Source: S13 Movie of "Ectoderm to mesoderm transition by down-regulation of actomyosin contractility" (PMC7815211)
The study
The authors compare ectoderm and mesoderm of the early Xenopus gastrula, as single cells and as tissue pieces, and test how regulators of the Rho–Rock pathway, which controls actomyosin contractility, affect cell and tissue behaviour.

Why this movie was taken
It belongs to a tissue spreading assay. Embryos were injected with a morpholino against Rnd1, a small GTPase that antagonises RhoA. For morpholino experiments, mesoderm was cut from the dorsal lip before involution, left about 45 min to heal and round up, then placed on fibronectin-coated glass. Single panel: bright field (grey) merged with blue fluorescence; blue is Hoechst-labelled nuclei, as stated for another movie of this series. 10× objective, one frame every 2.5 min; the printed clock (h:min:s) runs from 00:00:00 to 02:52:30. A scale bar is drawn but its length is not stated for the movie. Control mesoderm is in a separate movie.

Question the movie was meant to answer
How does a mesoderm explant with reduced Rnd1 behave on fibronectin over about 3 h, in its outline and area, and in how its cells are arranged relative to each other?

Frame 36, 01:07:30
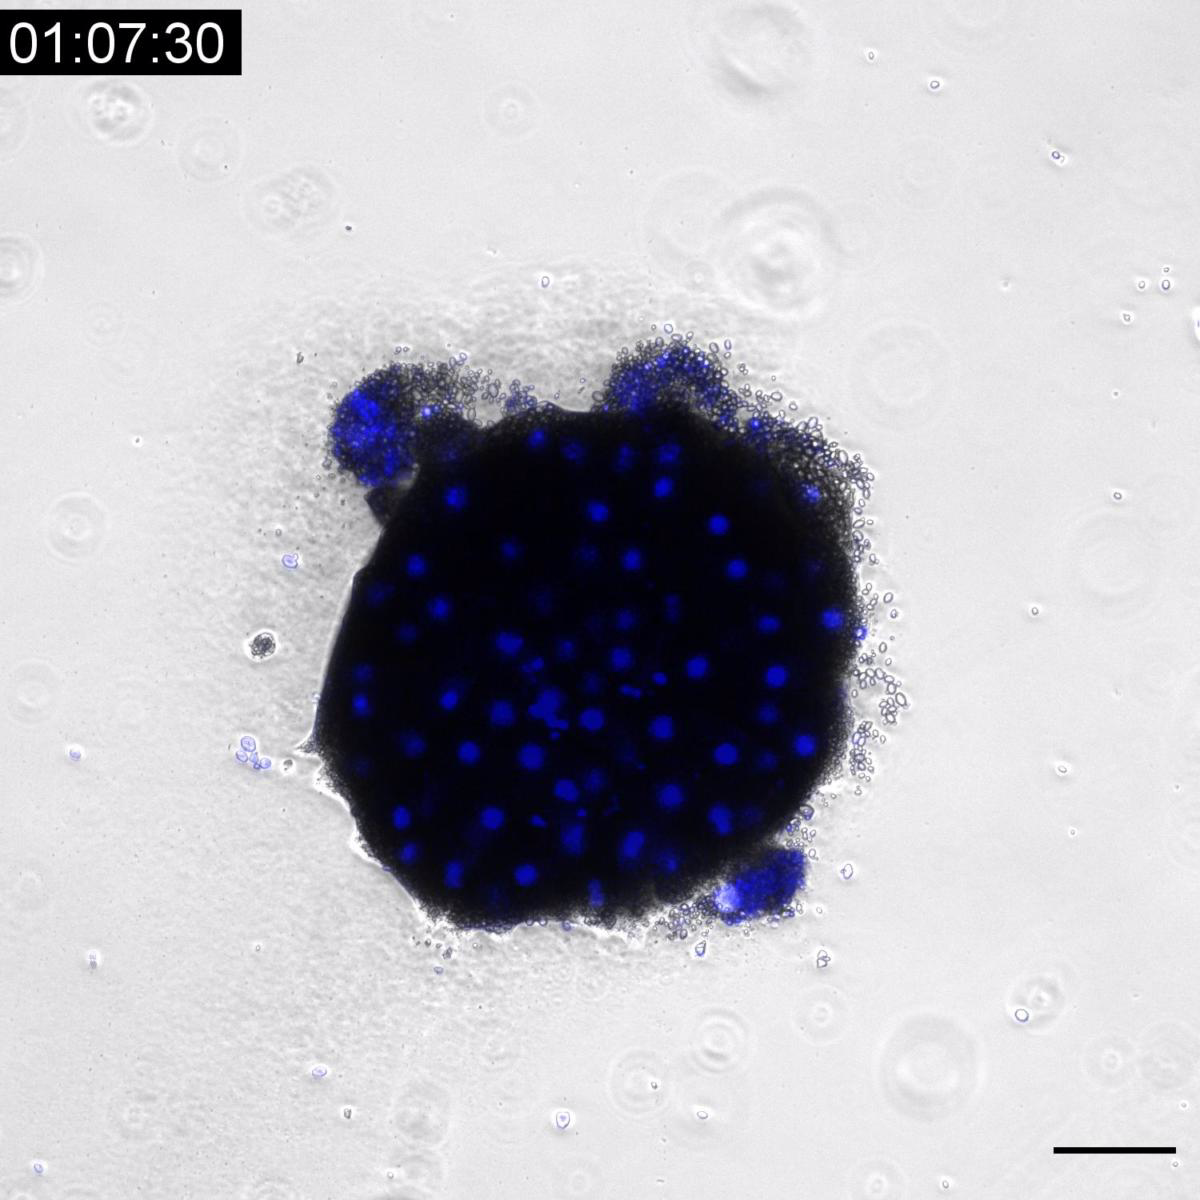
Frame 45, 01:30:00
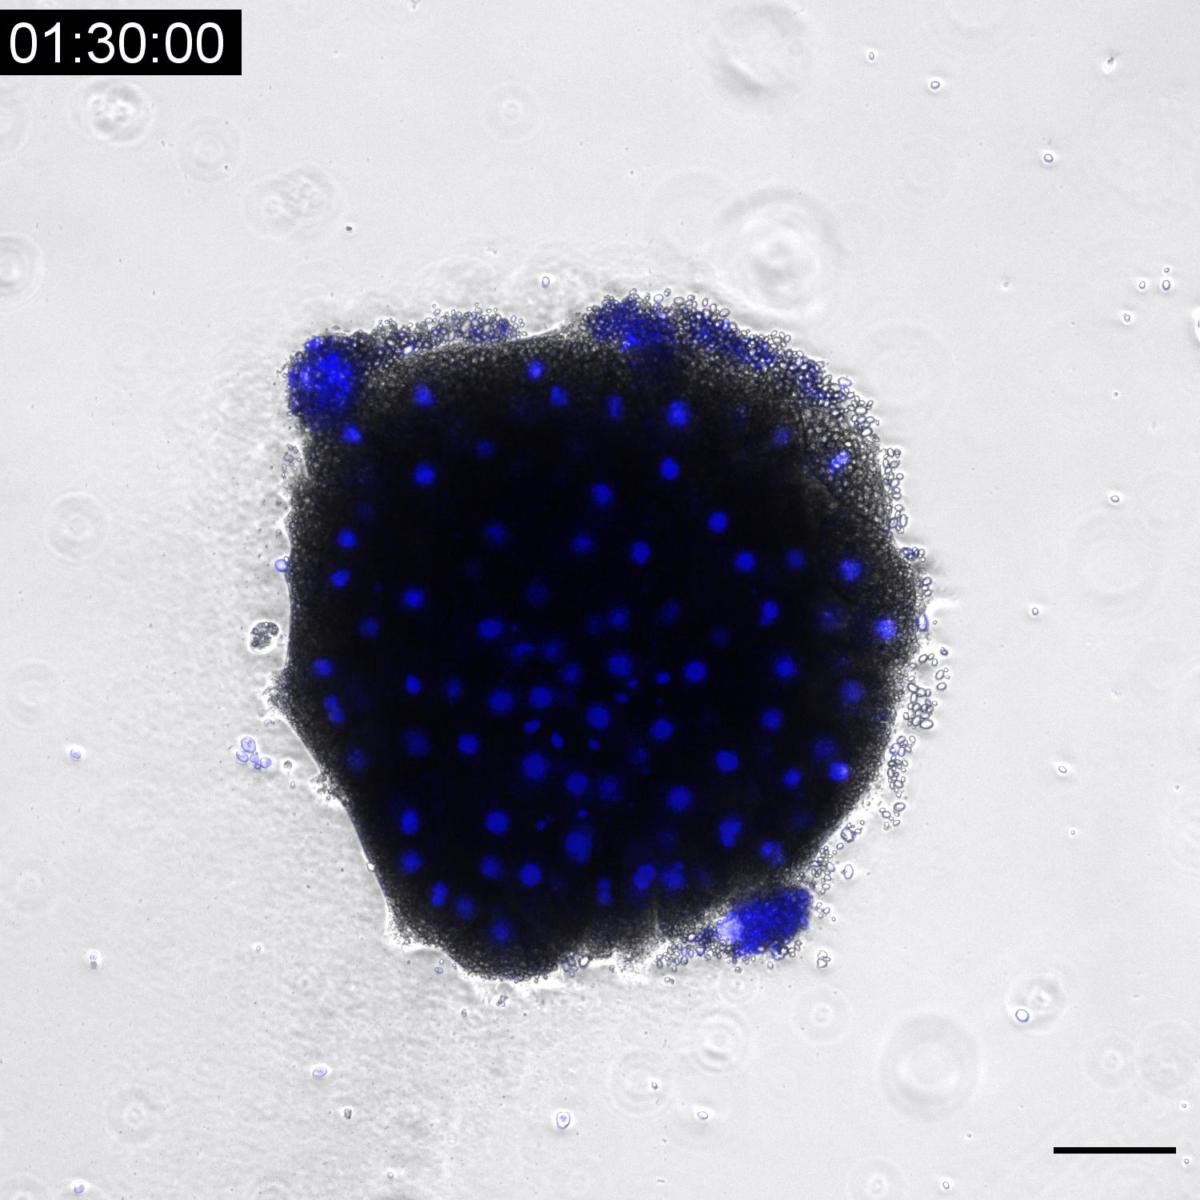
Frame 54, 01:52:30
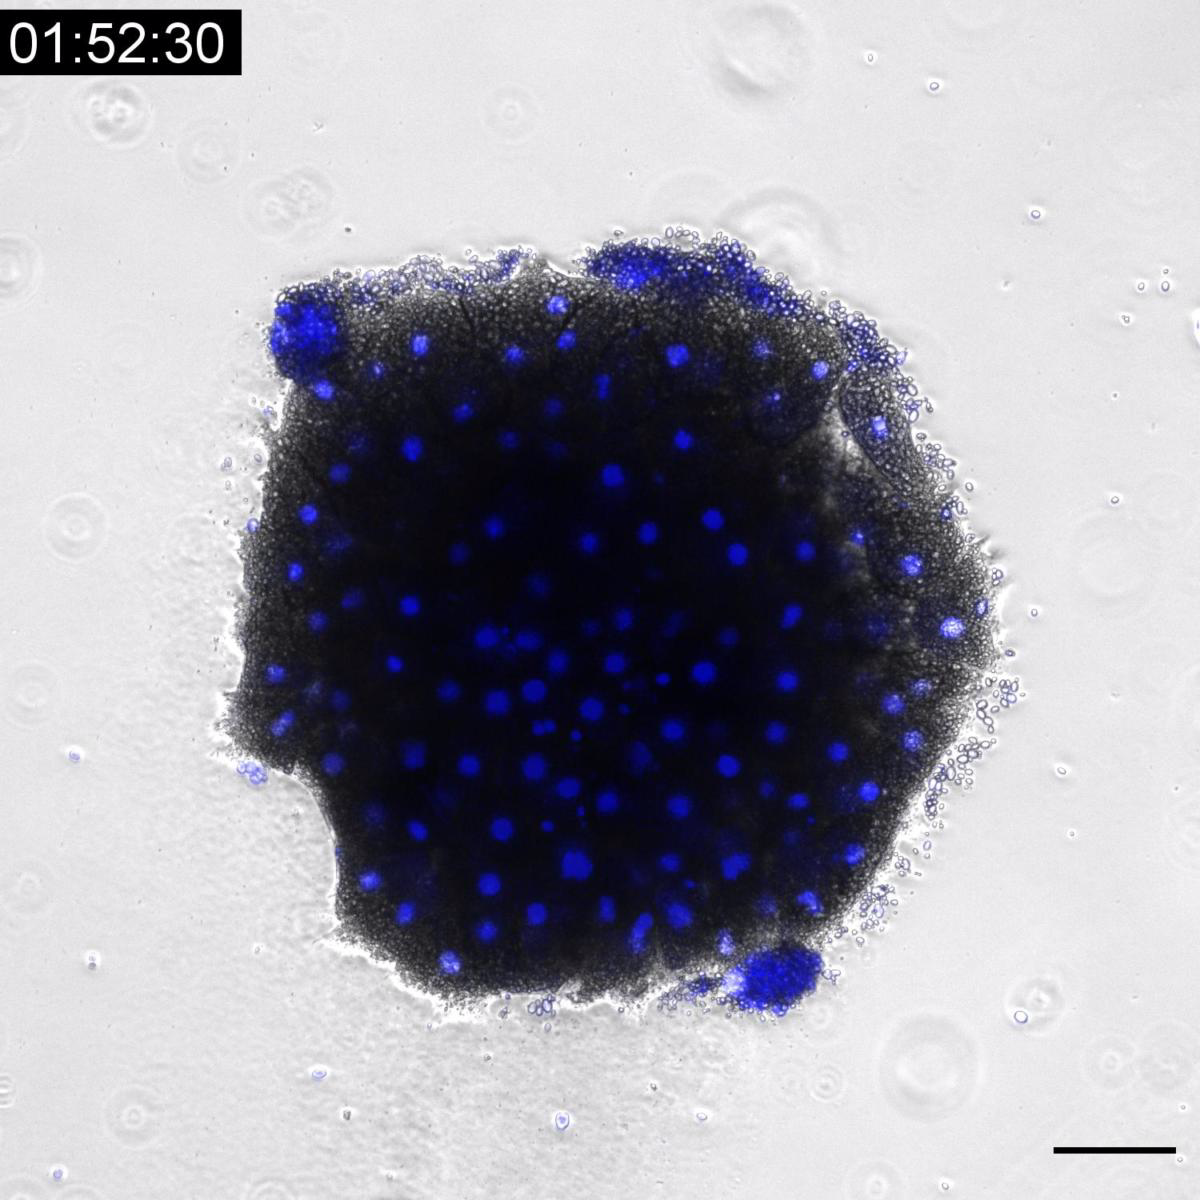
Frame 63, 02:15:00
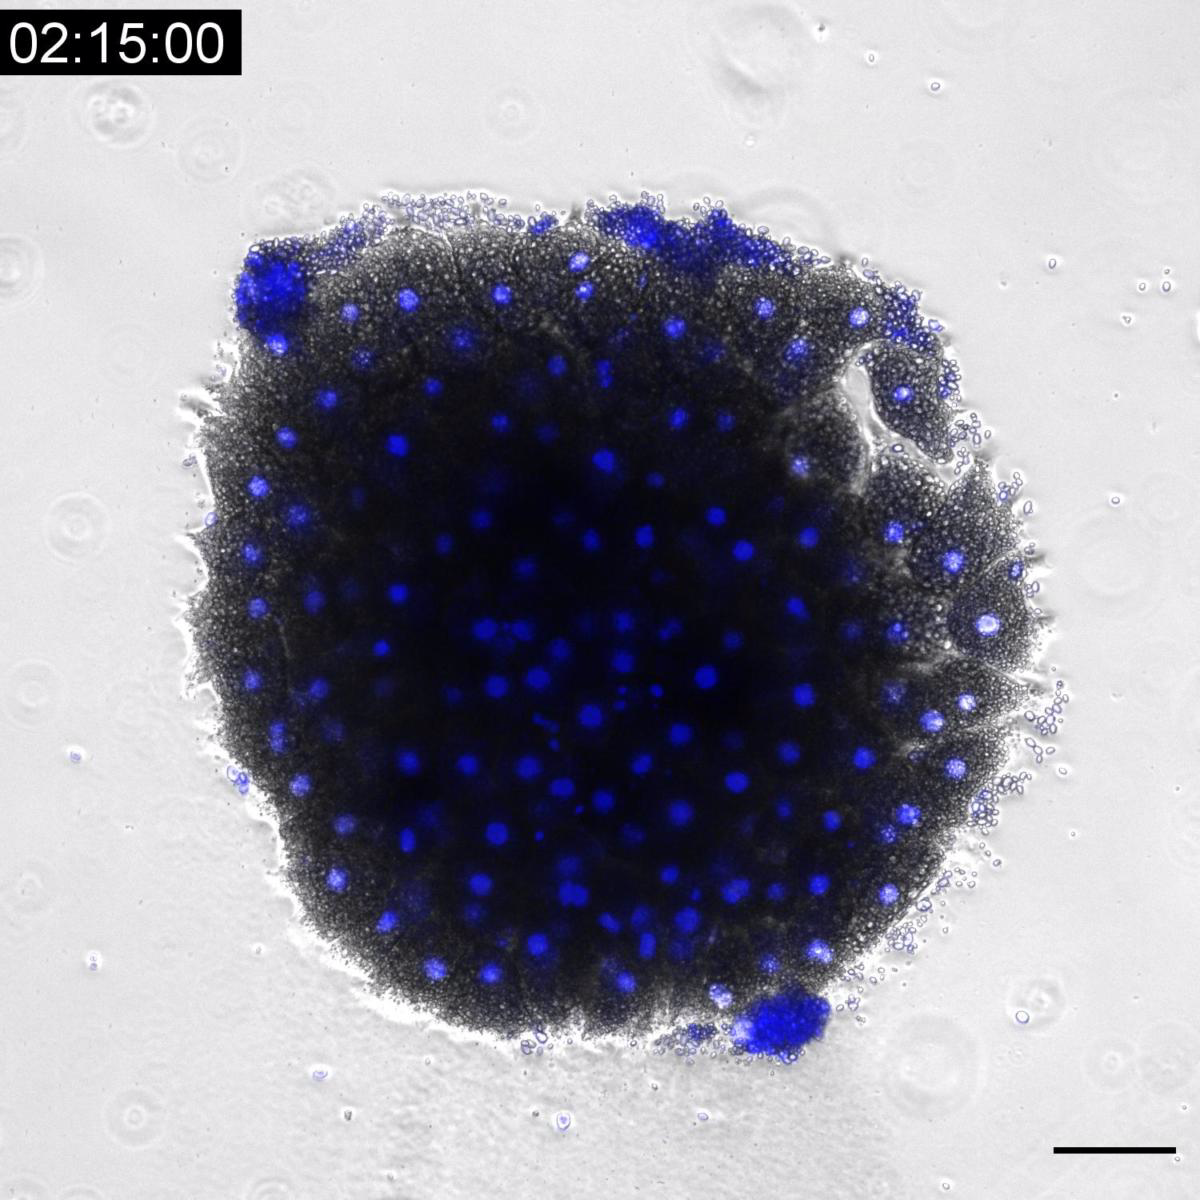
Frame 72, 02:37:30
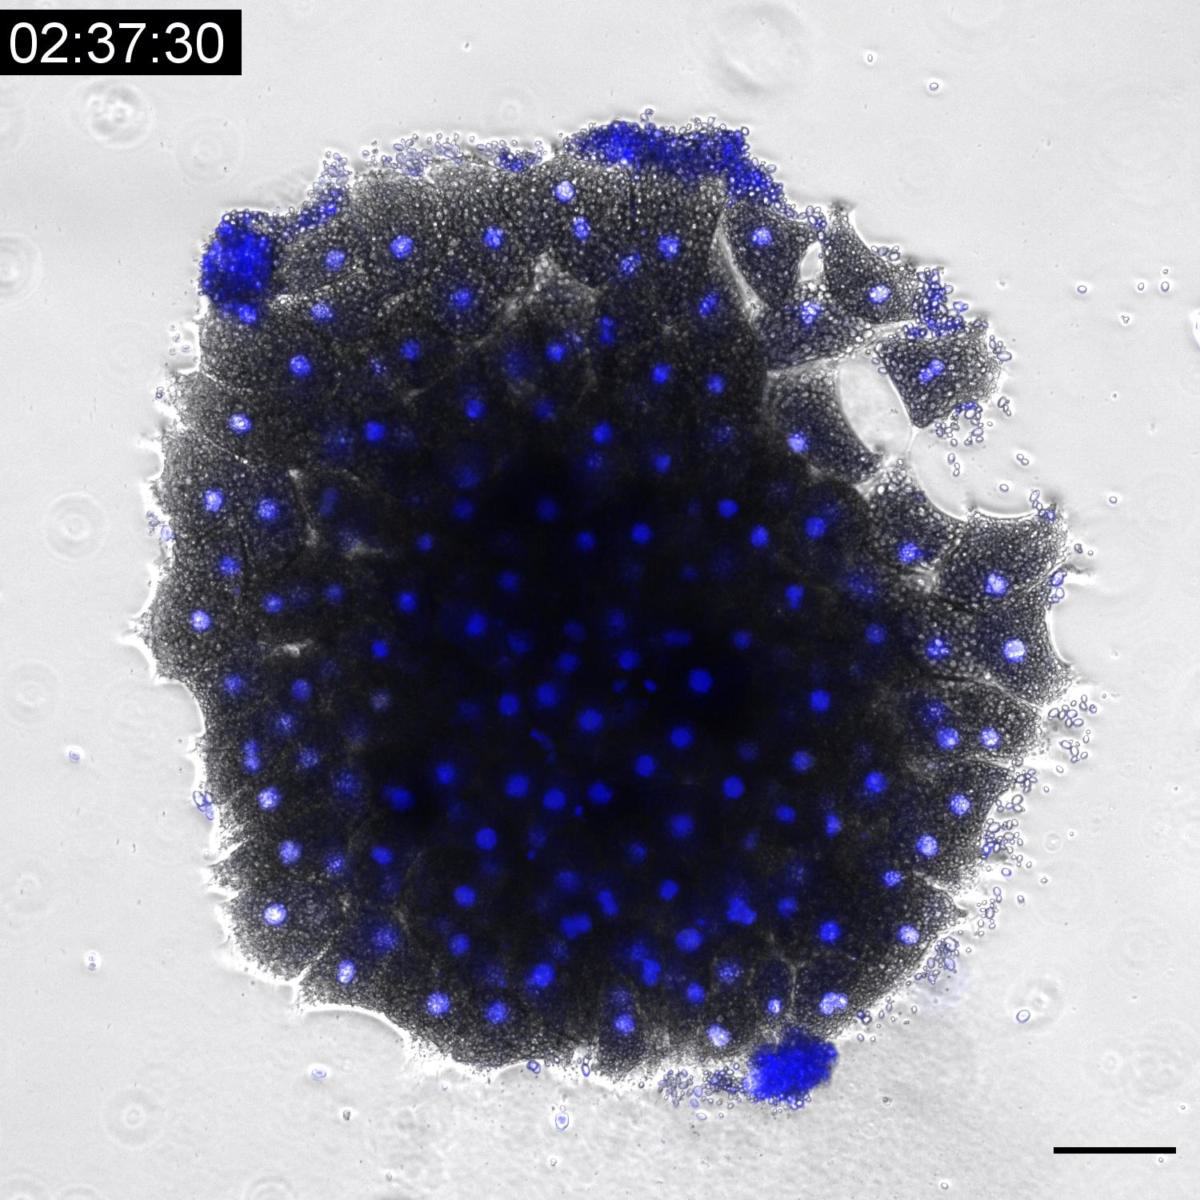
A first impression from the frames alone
Rnd1-depleted mesoderm spreads for longer and recoils less than the control explant, opposite to a simple excess-contractility prediction. Seen here: after about 01:10 the footprint grows almost continuously to about three times its start, with no plateau by 02:52. The largest recoil after that (lower left, about 01:55-01:57) costs about 2% of the area and is regained in about 10 min. Per the notes, the control starts at about 40 min, peaks near 2.2-fold and loses about a tenth of its area in single frame intervals. Established: Rnd1 antagonises RhoA, and excess Rho-Rock tension should oppose spreading. Inference: stronger or longer-lived adhesions, or retained cell-cell adhesion that spreads the load, could outweigh added tension. The larger explant, variation between explants or incomplete knockdown could also explain it.

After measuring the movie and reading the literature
Rnd1-depleted frog mesoderm spreads late without big recoils
One piece of frog mesoderm lacking Rnd1 starts spreading late, then expands to about three times its area with only two small pull-backs where one control piece has many; the paper already reports the late, extensive spreading, and why the pull-backs are few is untested.

No size-matched or replicate Rnd1-depleted explant was deposited, so the decisive test, counting recoils across explants, cannot be run here. What follows compares one explant per condition.

Mesoderm on fibronectin normally spreads and keeps snapping back. Outlined with one method at three thresholds, the control explant peaked at about 2.2 times its starting area and lost more than 5% in a single 2.5-min step 6 times in 69. The Rnd1-depleted explant reached 1.3-fold only at 80 min, against 60 in control, then grew to about 3.0-fold (2.8-3.1) without a plateau. It exceeded a 5% loss 0 times in 69 steps, and 1% only twice: about 3.5% at 01:00 and 2.6% at 01:57:30, the latter regained within 7.5 min. The observation holds for this pair.

It is not just normalisation: the largest retracted patch is less than half the control's in pixels. An equally large Shirin-depleted explant recoils, so size alone is unlikely. Aligned at 1.3-fold, steps below -2% in 37 frames number 1, 5 and 4 for Rnd1-depleted, control and Shirin-depleted. The first 11 of those frames barely differ (0, 1, 1); the contrast lies later. Locally the explant still loses ground: 12 of 444 sector steps exceed 5%, against 36 in control.

The cause is not shown. The reader's stronger adhesions or retained cell-cell adhesion sit badly with the paper's single cells, which adhere less to fibronectin and cadherin and have less vinculin in adhesions. I had favoured loosened cohesion, since gaps open at the upper right. My own test weakens it: recoils are rarest where no gaps are seen (6 of 370 sector steps against 6 of 74), Rock-inhibited mesoderm does not recoil though its area per nucleus stays flat, and Shirin-depleted tissue is loosely spaced yet recoils. The rise in spacing is 33% from frame 36 but 15% from frame 21. Variation between explants is at least as likely.

'Opposite' is also too strong: early spreading is significantly reduced, as excess contractility predicts, and final spreading is not significantly different.

The paper describes this movie as slow, then extensive spreading with loss of cohesion, attributed to unopposed Shirin; about one third of explants fail to spread. S8 Fig shows this explant and plots the mean of 15, with retraction arrowheads only on control and Shirin-depleted panels; single-explant traces omit Rnd1. Nearest outside work finds more spreading with higher contractility in carcinoma spheroids. What remains new is a recoil count in one explant.

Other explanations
1. Loosened cohesion, so tension is not passed across the sheet; about 28%. FOR: gaps; the paper's loss of cohesion; the difference in recoils appears mainly in the later 26 frames, about when gaps open. AGAINST: recoils are rarest where no gaps are seen (6 of 370 sector steps, against 6 of 74 in the gapped sectors); Y27632 mesoderm does not recoil although its area per nucleus is flat; ShirinMO has wide spacing yet recoils; the paper's Rnd1MO dispersion ratio has a median near 1.0 and no mark against control (S8K).
2. Late start, so filmed before its recoil phase; about 12%. Matching at 1.3x weakens it.
3. Stronger or longer-lived matrix adhesions (first reader); about 10%. AGAINST: single RndMO cells have less vinculin in adhesions and fewer adhere to FN, about 25% against 60% (Fig 4F, G). Cells in explants may differ.
4. Retained cell-cell adhesion spreading the load (first reader); about 6%. AGAINST: gaps, and lower cadherin adhesion (Fig 4H). FOR: most of the rim has no visible gaps.
5. Large starting size; about 4%: the ShirinMO explant is as large and recoils, but is a different condition; no size-matched control was available.
6. Segmentation, drift or focus: under 3%; three thresholds agree and control recoils are found by the same method.
Incomplete knockdown cannot be judged.

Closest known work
Nearest: PMC7815211 (opened), same explant and result. Left as new: only an explicit recoil count for this one Rnd1MO explant.
PMC11696905 (passages read): EpCAM depletion raises contractility yet MCF7 spheroids spread more, explained by the balance of tensions between interfaces. Same: more contractility need not oppose spreading. Differs: cohesive spreading, carcinoma cells, no Rnd1.
PMC2683942 (passages read): Rnd1 MO rescues Unc5B-induced deadhesion in Xenopus; opposite direction, other assay.
PMC8786814, PMC12442610 (search openings only): active wetting of cell clusters; not opened.

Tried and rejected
Cohesion as the leading cause: tested by sector and by condition and lowered from about 50% to 28%, because recoils are rarest away from the gaps, Y27632 is not looser by this measure and ShirinMO is loose but recoils. My earlier statement that Rock-inhibited mesoderm loosens here is withdrawn for area per nucleus (the paper calls it slightly dispersive; gaps are visible late in S12). 'Rises by a third' depends on starting at frame 36; from frame 21 it is 15%. The first segmentation gave no output. Drift: the upper-right patch in the main movie was invaded by tissue or moving debris and discarded. Nuclear counts vary by about 10-20% with detection threshold. Hull solidity did not help.

